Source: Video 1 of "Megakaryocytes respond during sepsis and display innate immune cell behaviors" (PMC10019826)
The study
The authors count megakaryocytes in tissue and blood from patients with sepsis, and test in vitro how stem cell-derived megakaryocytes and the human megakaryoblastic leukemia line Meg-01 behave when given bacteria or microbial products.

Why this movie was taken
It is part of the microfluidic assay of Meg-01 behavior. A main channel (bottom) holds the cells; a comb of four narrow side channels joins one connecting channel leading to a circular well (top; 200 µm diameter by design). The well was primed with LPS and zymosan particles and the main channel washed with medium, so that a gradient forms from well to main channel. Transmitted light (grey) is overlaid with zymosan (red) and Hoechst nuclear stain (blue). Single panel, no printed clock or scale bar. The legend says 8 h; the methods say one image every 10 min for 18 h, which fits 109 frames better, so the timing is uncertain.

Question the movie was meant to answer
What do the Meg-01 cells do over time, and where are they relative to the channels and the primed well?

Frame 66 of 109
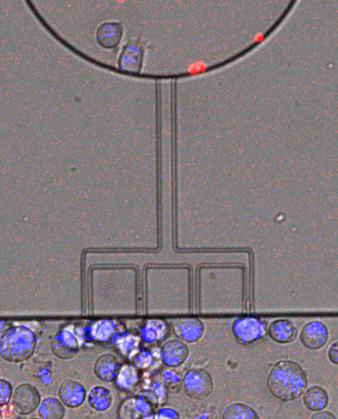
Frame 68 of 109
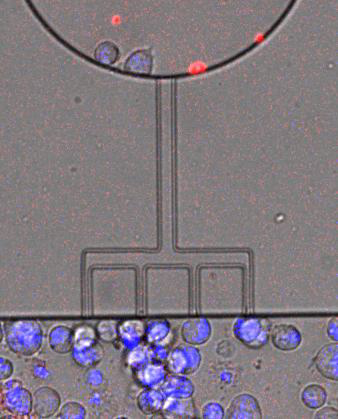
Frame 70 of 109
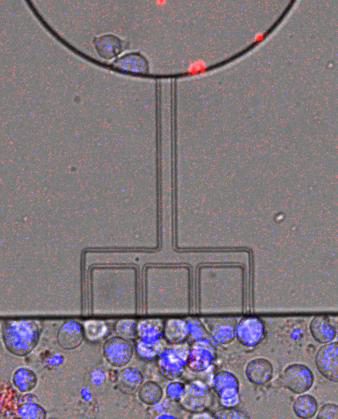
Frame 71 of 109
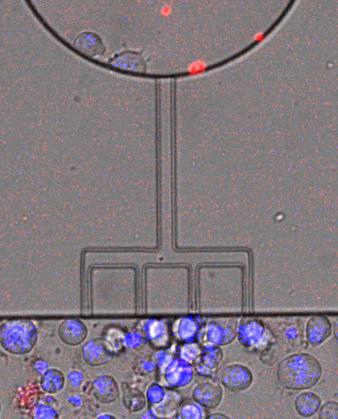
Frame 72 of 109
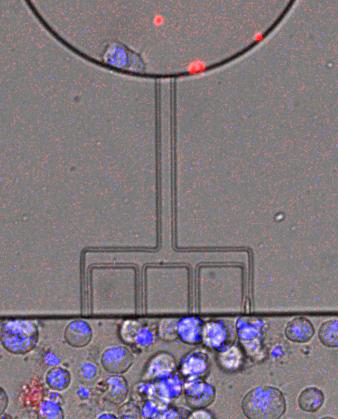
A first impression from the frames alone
Possible cell-in-cell structure: a bright Hoechst-positive body stays with one large Meg-01 cell for hours. Seen: from about frame 66 a large cell sits by the wall. By about frame 75 a bright, rounded, Hoechst-positive body overlaps it, and the two seem to drift together toward the first entrance while neighbours exchange places. In the close-ups of frames 105 and 109 the bright body lies inside the large outline, with the rest of the Hoechst signal pushed to the other side like a crescent. Known: megakaryocytes can carry living cells inside them (emperipolesis), and cultured cells can undergo entosis. Inference: a long-lived, co-moving pair with a displaced nucleus fits internalisation better than a passing overlap. A cell stuck on top remains a strong alternative, because bright contrast here often marks cells above focus. The notes mention only one short overlap elsewhere.

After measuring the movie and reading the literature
Cell-in-cell look is probably stacked cells
A bright cell that seems to sit inside one large megakaryocyte-like cell is probably a second cell lying over or against it, because it wanders around the large cell and passes its edge in some frames, although no depth images exist to prove this.

The test that would settle this, a z-stack or a membrane label, does not exist for this movie. What follows concerns one pair of Meg-01 cells.

What is there. A large cell, about 24 um across, lies against the channel wall and a bright Hoechst-positive body, about 13 um, overlaps it. They drift together toward the first entrance; this was measured over frames 84-109 and followed by eye from 66. If the 10 min interval printed in Video 5 applies, the measured part is about 4 h and the whole about 7 h.

Why stacking is more likely than enclosure. The body roams from lower right to below centre, left, upper left and left edge. Its rim passes the outline by 1.4-2.1 um in 3 of 11 measured frames, and bright wisps lie outside the outline in 6 of 20 frames. Its brightness in 3 frames is near that of 4 other bright patches and above 2 in-focus cells. One bright neighbour rides over others and leaves. In Video 5 one very convincing cell-in-cell picture (frame 29) comes apart by frame 32, so stacking can produce the look.

What speaks against my reading. In 8 of 11 frames the rim is inside or within fitting error. At 104-108 the body is round and only 0-11 bright pixels lie outside. It is at or slightly above the brightest comparison cell at 105-107, which a refractile inner cell might also be. The look-alikes I followed were short, while this pair lasts hours. The owner of the wisps was not shown, and at 95-96 some may be halo. For these reasons I put stacking at about 80%, late entry from about 104 at about 10%, and enclosure throughout at about 4%.

The nuclear crescent. It is visible at 105 and 107, but at 109 the blue lies beside the body and the far half is nearly empty; blue clips in up to 42% of body pixels.

Seen and untested. Seen: overlap, shared drift, roaming, partial outline crossing. Untested: height, adhesion, any cause. Room for stacking is inferred from device heights.

Print. The paper's text has no cell-in-cell term; Figure 3, Figure 4 and the DataSheet passages do not address it. The nearest opened paper, PMC6494422, shows neutrophils passing through megakaryocytes by labelled confocal imaging. Nothing new is established here; the pair is a warning about reading these overlays as cell-in-cell.

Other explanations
(a) Late internalisation (entosis or emperipolesis-like) from about frame 104: for, round body, little outside (0-11 px at 104-108), crescent at 105 and 107; against, body back at the left edge at 108-109 with 19 px outside at 109, no vacuole ring seen, no depth data. About 10%.
(b) Internalised throughout 66-109, as proposed: for, 4 of 11 frames inside and 4 within error; against, 3 of 11 past the outline, wisps outside in 6 of 20 frames, roaming. About 4%.
(c) One cell with a raised lobe, or a fusing or dividing pair: for, co-movement; against, separate round contour at 104-109. About 6%.
(d) Drift, splicing or display: drift under 1 px in the sampled frames, so the overlap is real; clipping weakens the crescent.

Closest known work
Nearest opened: PMC6494422 (passages), live imaging of neutrophils entering and leaving megakaryocytes over minutes to more than an hour; it differs in being heterotypic and confocal with membrane label, and shows a neutrophil staying attached on the surface after exit. PMC4796794 (passages): intact cells inside cultured megakaryocytes of gray platelet patients, none in controls. PMC8534218 (one passage): entosis gives a fully enclosed cell in a giant vacuole with a crescent host nucleus, 12 h or longer. PMC8325834 (not opened, listing): leukocyte engulfment by cell lines. What is left as new: nothing established; a homotypic Meg-01 event would be new relative to these, but five targeted searches are limited and enclosure is not shown.

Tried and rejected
Automatic thresholding broke the bright body into pieces (largest piece sometimes an outside wisp, offsets 17-23 px), so only its outside-pixel counts are used; the hand-set circles carry the positions, without a second scorer. Blue-minus-green maps were not trusted for the crescent because blue clips. The bright-patch list mixes cells and clusters and gives no counts used here.

